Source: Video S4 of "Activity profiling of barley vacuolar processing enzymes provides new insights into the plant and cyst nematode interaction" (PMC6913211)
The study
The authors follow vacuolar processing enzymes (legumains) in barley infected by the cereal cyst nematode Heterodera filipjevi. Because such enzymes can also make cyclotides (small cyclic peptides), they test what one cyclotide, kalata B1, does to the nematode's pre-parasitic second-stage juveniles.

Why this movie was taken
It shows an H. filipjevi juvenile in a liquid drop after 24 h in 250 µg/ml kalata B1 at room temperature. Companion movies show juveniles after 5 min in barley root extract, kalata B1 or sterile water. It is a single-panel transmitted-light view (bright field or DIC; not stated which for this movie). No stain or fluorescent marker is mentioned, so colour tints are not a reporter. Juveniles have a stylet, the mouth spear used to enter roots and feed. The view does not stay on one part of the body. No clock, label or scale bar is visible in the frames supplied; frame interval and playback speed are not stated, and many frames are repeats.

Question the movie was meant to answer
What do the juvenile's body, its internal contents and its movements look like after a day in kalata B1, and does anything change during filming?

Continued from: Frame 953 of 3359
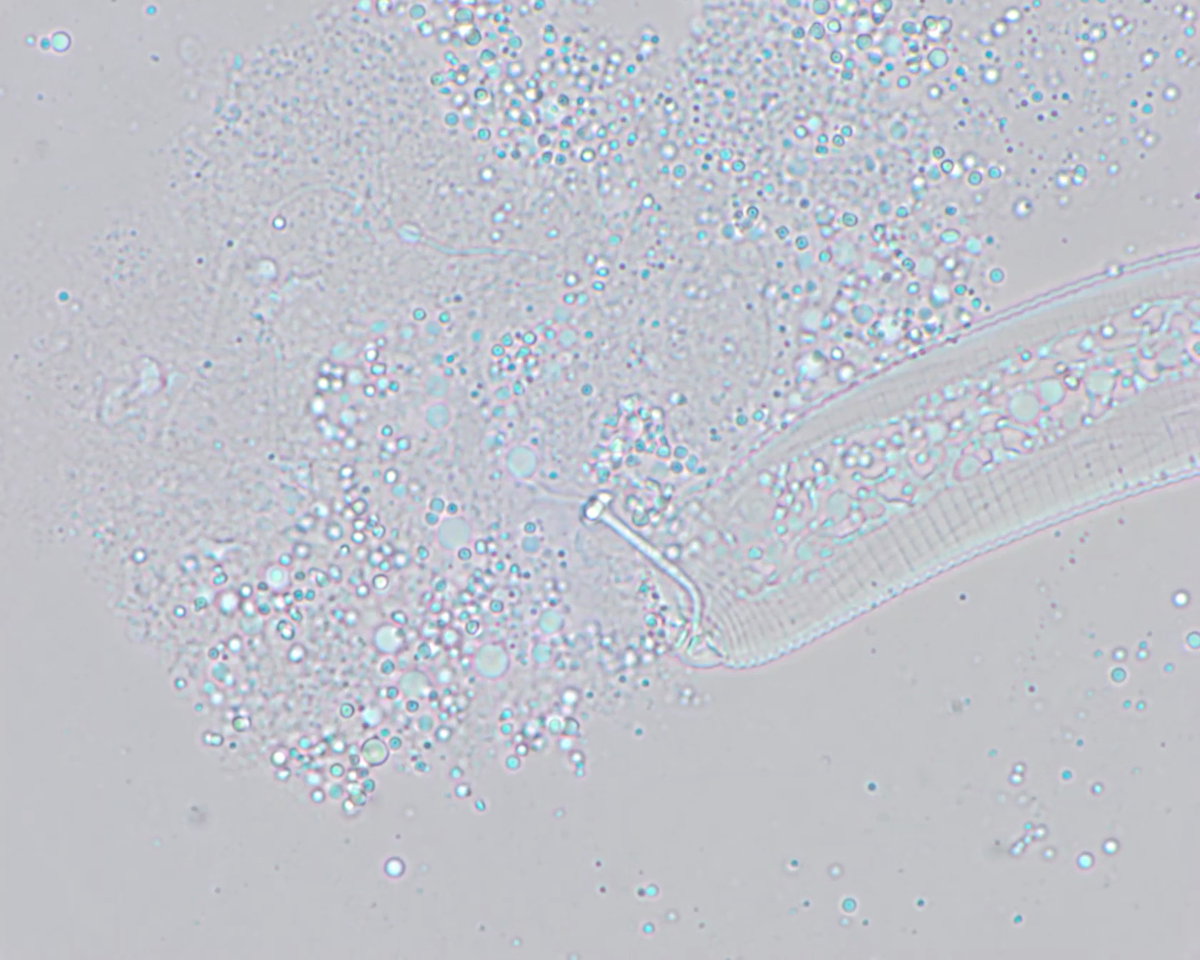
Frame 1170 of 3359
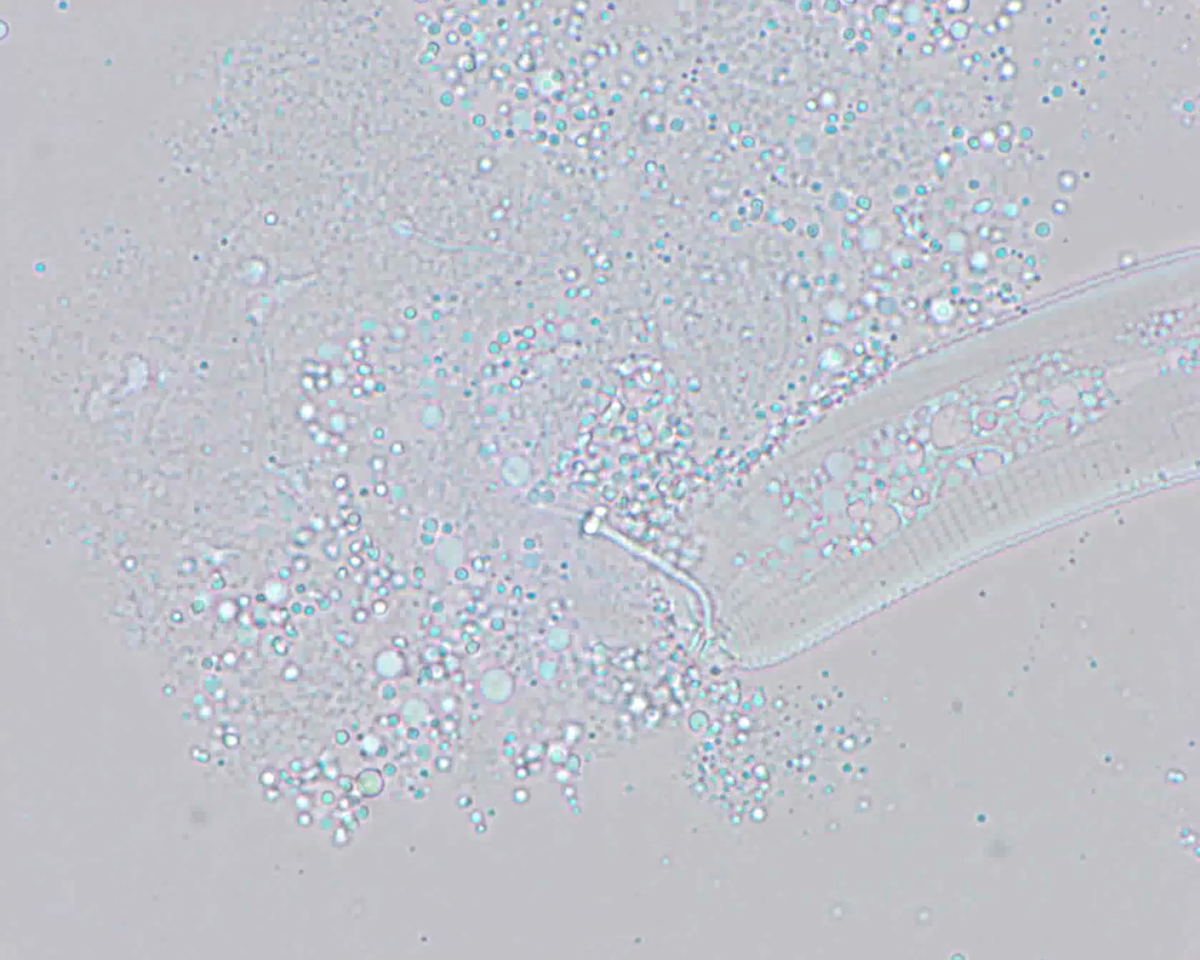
The carcass expels more soft tissue in several short surges, so the stop-start emptying is still being driven from farther back. Each time, droplets in the trunk blur into streaks and then resolve again as flow slackens. The strongest surge, about midway, makes the column look faint, but large pale compartments stay recognisable through it and hardly move, so the trunk is not emptied: faster-moving material slips past tissue that is stuck or slow. As flow slackens, stretched outlines in this column give way to rounded pale compartments, as membrane-bound vesicles or droplets do when shear falls. Its rear now narrows and breaks, suggesting the supply is becoming discontinuous.

The expelled droplets crowd between the stylet and trunk, run back along the outside of the breached flank, and form a new plume around the lips on the previously clear side. The cuticle there still looks continuous, so material probably spills around the head past the crowded breach, although a second small tear at the lips cannot be excluded.

The head recoils only slightly while the knobs hardly move, with no thrust or muscle wave. This looks like passive mechanics and does not separate kalata B1 from other causes of rupture.

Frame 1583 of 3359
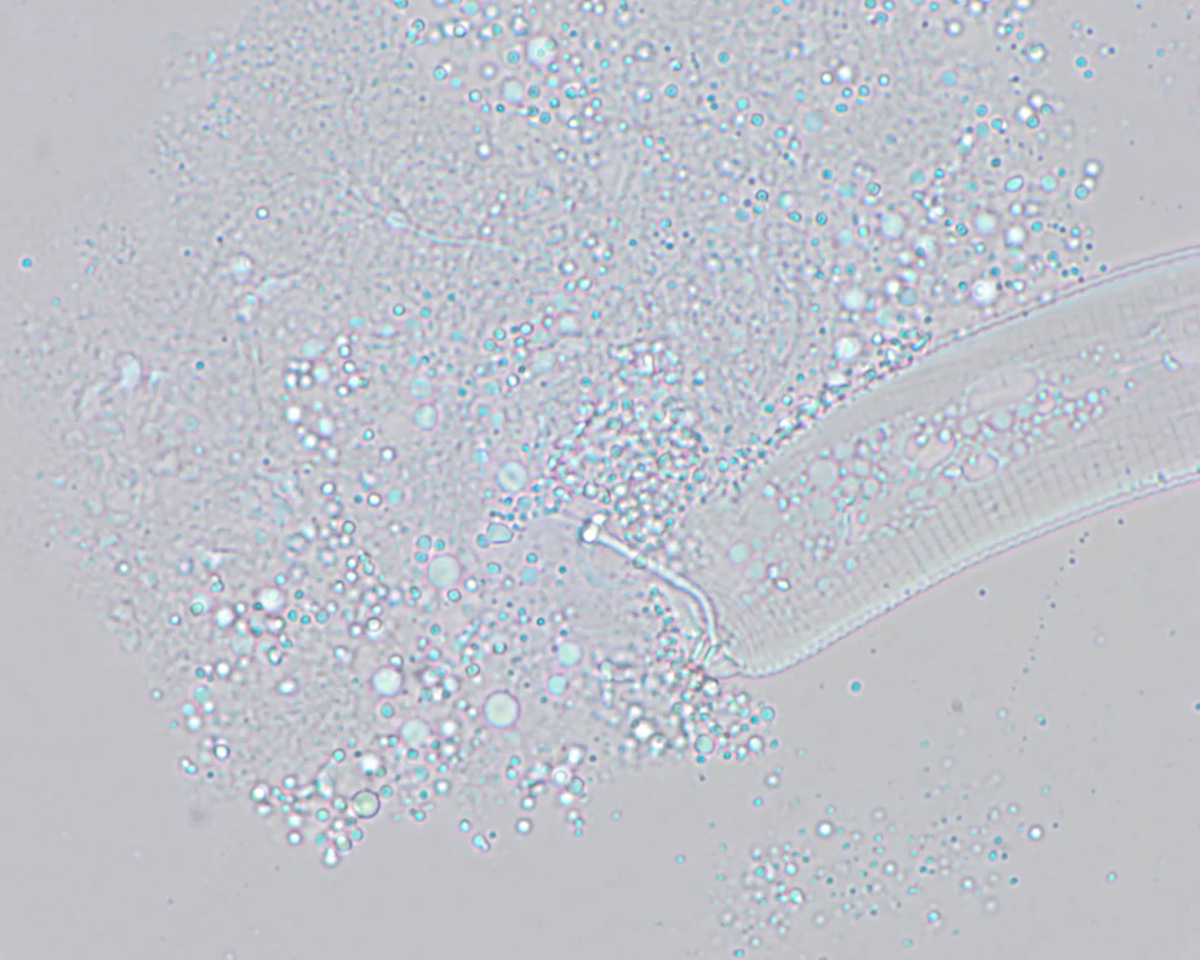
The carcass is still emptying, but slowly and with a thinning supply, as its remaining soft tissue creeps toward the breach in loose clumps. The gap behind the last column proves temporary: more material follows it, including a large oval compartment. By the end the rear of the visible trunk is again nearly clear, with only sparse droplets and thin strands. Residual pressure or wall recoil is probably running low, though more tissue could still lie farther back.

The pale compartments stretch into ovals and teardrops as they move, while the small refractile droplets stay round. This fits soft vesicles or cell remnants among stiffer, surface-tension-bound lipid; some closed outlines therefore survive both treatment and rupture.

Outside, the cloud expands modestly on all sides, and droplets pile up between stylet and trunk. The plume beside the lips drifts off as a detached puff with few followers, which favours a brief spill around the head over a second leaking tear. The head and stylet barely move, and no muscle activity is visible.

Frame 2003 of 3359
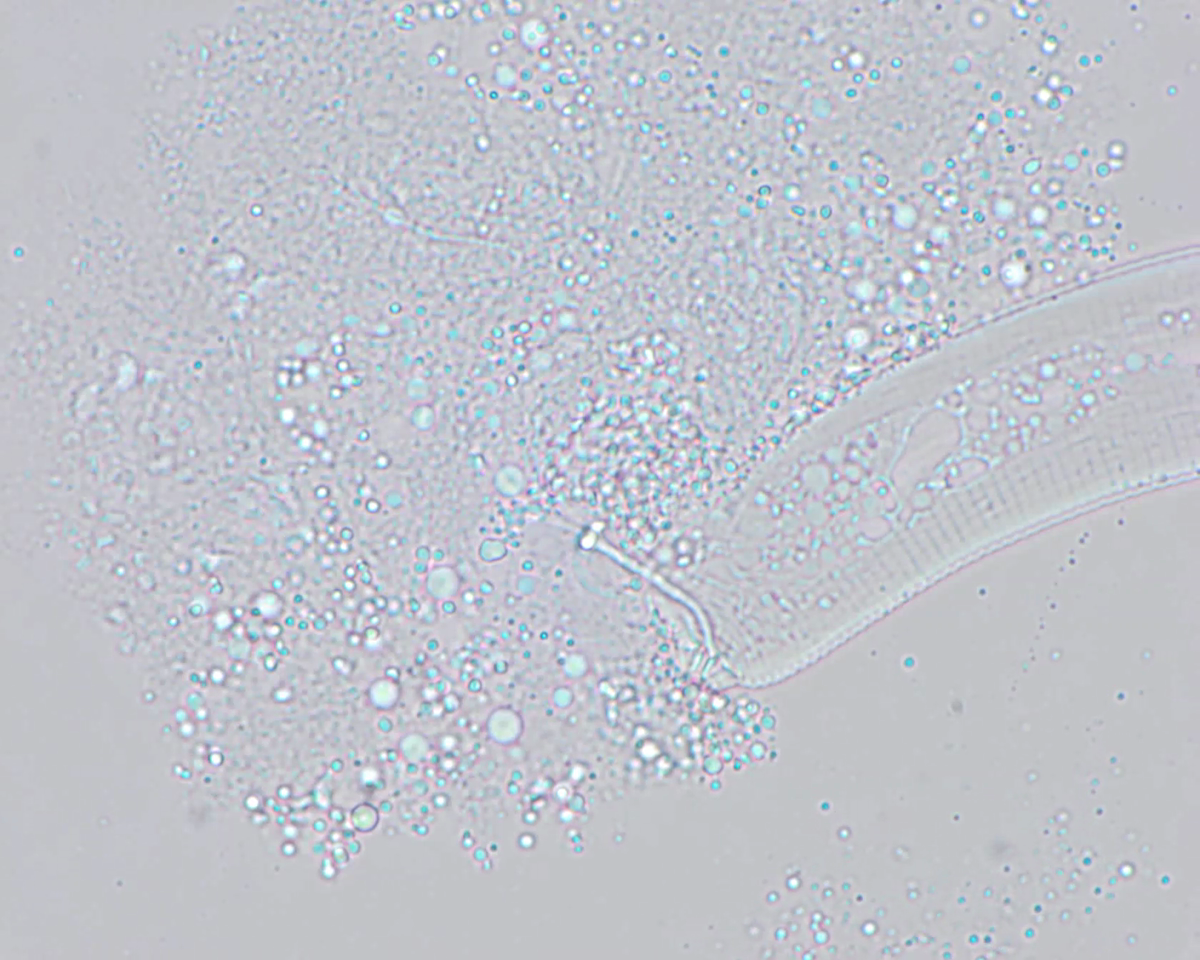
The carcass keeps emptying at a slow creep, and its supply has not run out: the rear of the trunk that looked nearly clear is resupplied by more pale compartments and droplets. That weakens my earlier suggestion that the drive was nearly spent. Two large compartments file toward the breach, slowly at first, with the second advancing faster near the end.

Each compartment bends between oval, upright and angular shapes, while small droplets line its edges like lace. These are probably soft vacuoles or cell remnants with lipid caught in the surrounding material, although watery gaps between tissue fragments would look similar. The leading one is no longer distinct by the end; whether it burst, deformed or left focus is unclear.

Outside, no new clump erupts. The cloud spreads slightly away from the breach, and the detached puff drifts farther off and thins. The head and stylet shift only slightly, without thrust or a bending wave, so passive outflow remains the best reading, with no new evidence about kalata B1's role.

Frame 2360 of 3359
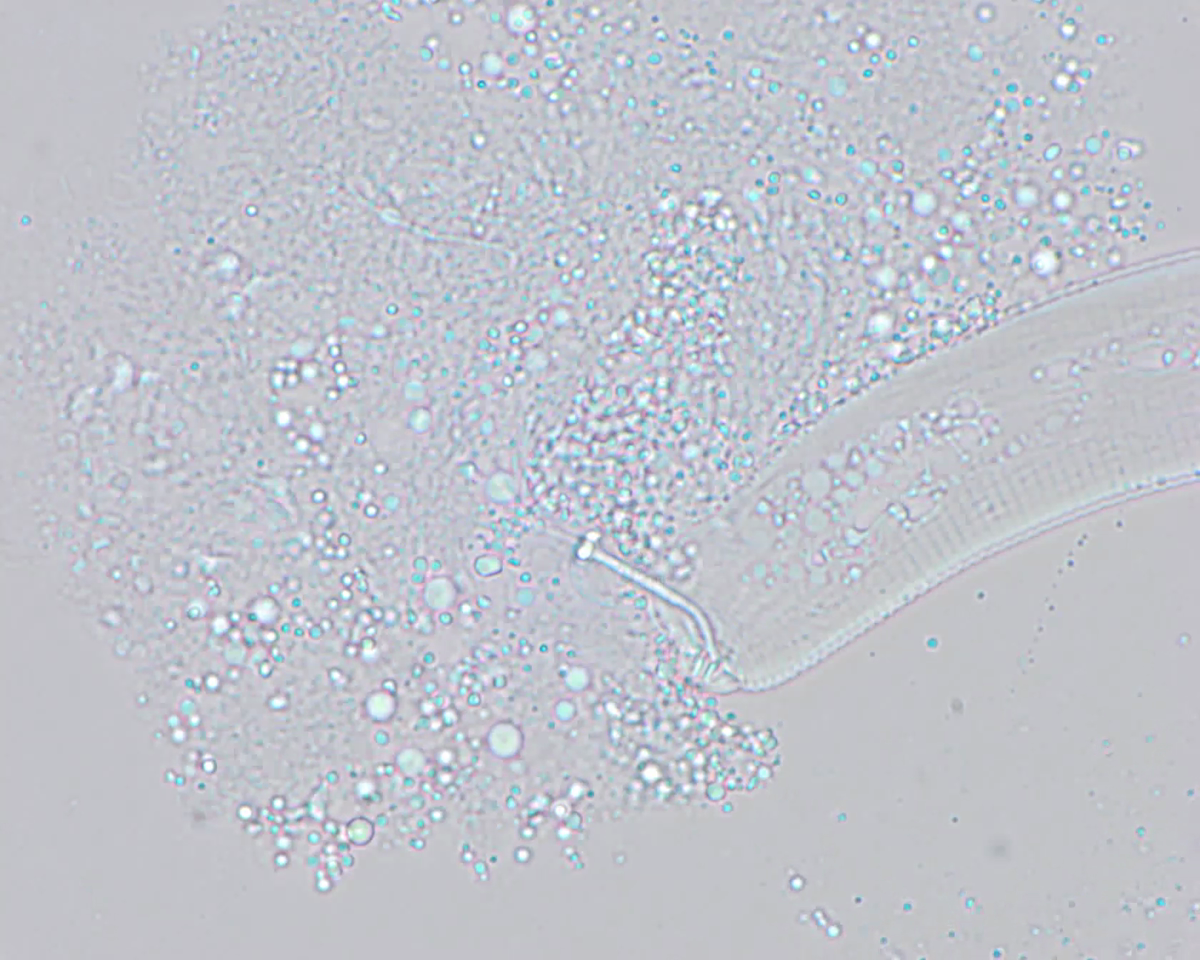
The carcass fires another pulse of its insides through the breach, so the slow creep was a lull rather than the end of the drive. Early on, the column in the trunk stretches into streaks, and the large oval compartment is lost from view, carried forward, deformed or burst. Outside, the packed droplets already beside the stylet knobs, probably intestinal lipid, advance by nearly a stylet length into a tongue about two stylet lengths long. They push aside older fine granules, which line up in curved streaks, and shift pale spheres back along the flank.

The tongue then nearly stalls and broadens slightly. Inside, droplets just behind the breach hardly move after the pulse, while compartments and droplets farther back keep advancing and close up behind them, partly refilling the trunk. This fits soft tissue that repeatedly plugs the exit and then yields under pressure from farther back. The crowded droplets mostly stay separate, as expected if a phospholipid and protein coat resists merging.

The head and stylet barely shift, and the puff drifts mostly out of view. Nothing suggests muscle activity or clarifies kalata B1's role.

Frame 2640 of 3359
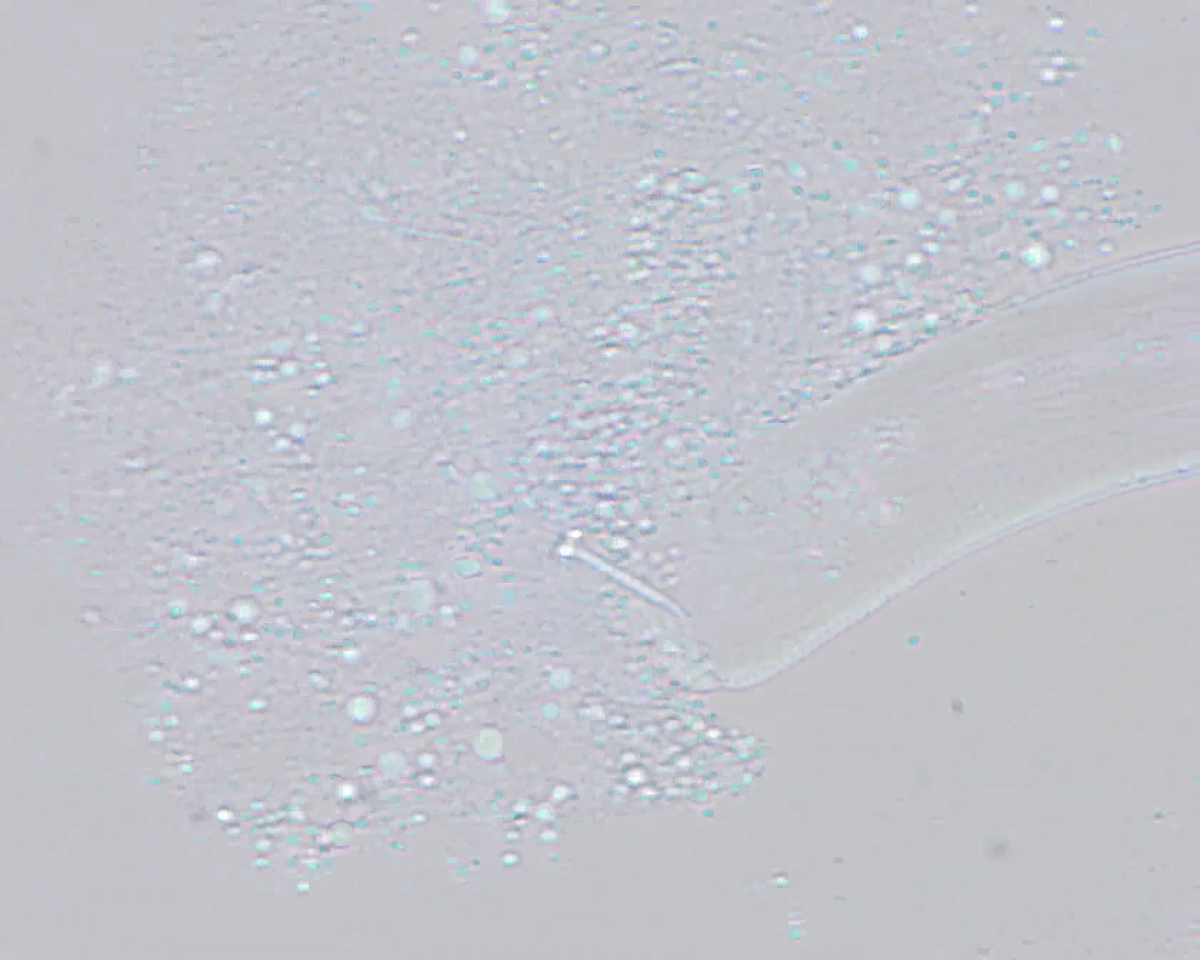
The carcass has almost stopped emptying. For most of this interval the trunk column only creeps and rearranges, its pale compartments shifting and changing outline slightly as a few droplets follow from behind. The expelled tongue does not advance; its packed droplets loosen a little but mostly stay separate, and the larger spheres outside keep their size and positions relative to one another. The driving pressure or wall recoil is therefore now weak, or soft tissue is again plugging the way out. Earlier lulls ended in pulses, so this one need not be final.

The sudden streaking at the end is not another burst: stylet, trunk and cloud shift together while optical dust stays put, so the stage has probably moved. The blur hides the column, so its faintness does not show that the trunk has emptied.

The stylet and body wall show no independent movement, and nothing new bears on kalata B1's role.

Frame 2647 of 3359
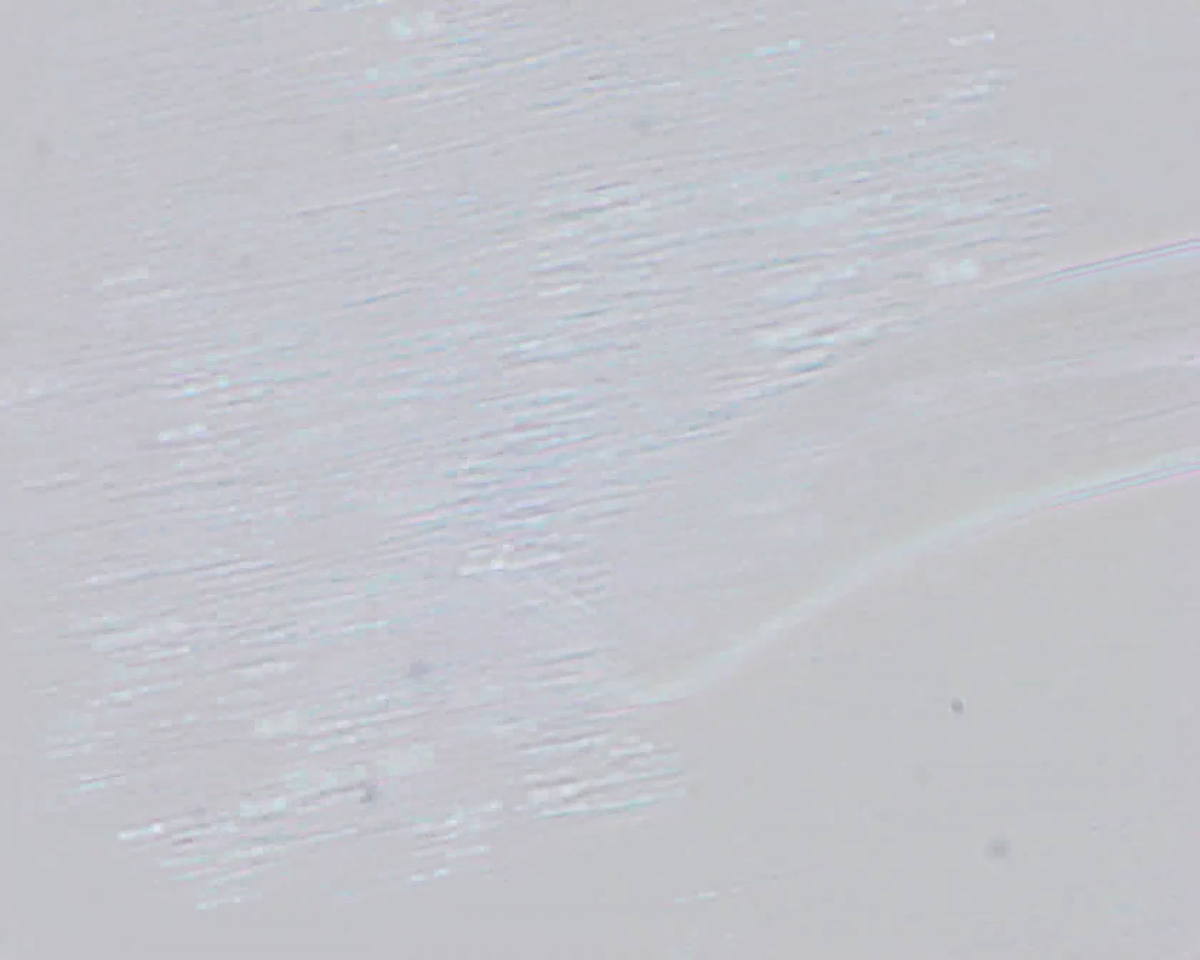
The carcass shows no biological change that can be resolved here. Its body wall and the whole expelled cloud are carried together by roughly half a stylet length, with the trunk trailing behind the head, while optical dust stays put. This supports the earlier reading of a stage movement, probably to bring more of the hind body into view.

The streaks run nearly parallel inside the trunk, along the flank and throughout the cloud. A fresh burst would instead fan out from the breach and move past the head. The expelled clumps broadly keep their arrangement around the head, so the lipid-rich contents and surrounding liquid seem to travel with the carcass rather than being stirred apart.

The stylet and compartments are nearly lost in motion blur, so this shows neither their loss nor renewed emptying. The newly visible stretch of trunk has a continuous outline on both sides, but its contents cannot yet be judged.

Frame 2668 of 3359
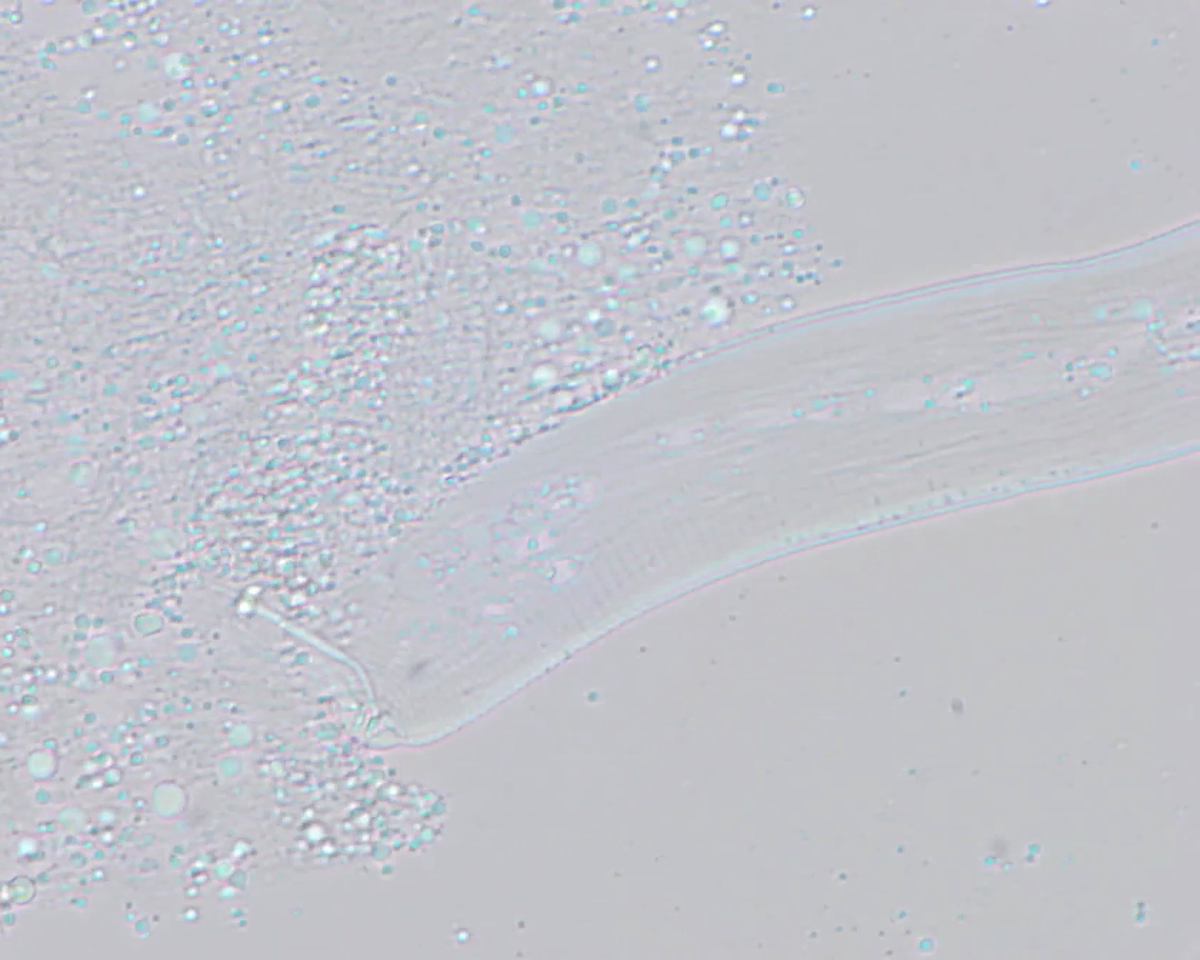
The carcass still holds a thin column of its insides, and no new outflow can be resolved. Its head, cloud and even droplets far out in the drop travel together by more than a stylet length, and are still moving at the end, while optical dust stays put. This confirms a stage movement, and the earlier fading of the column as motion blur rather than emptying.

The newly exposed trunk suggests why outflow has weakened. Pale compartments with a few droplets remain behind the breach, but farther back the column narrows to a sparse, broken thread, probably collapsed intestinal remnants, before denser droplets reappear at the rear. Some supply is therefore left, poorly connected to the breach.

Lengthwise striations, probably muscle or wrinkled wall, flank this thread, and fine cuticular rings persist on the intact side. Expelled droplets remain separate spheres, and the stylet keeps its curved, tip-held pose without thrusting. The wall beyond the breach looks structurally intact, which argues against visible general cuticle breakdown but does not settle kalata B1's role.

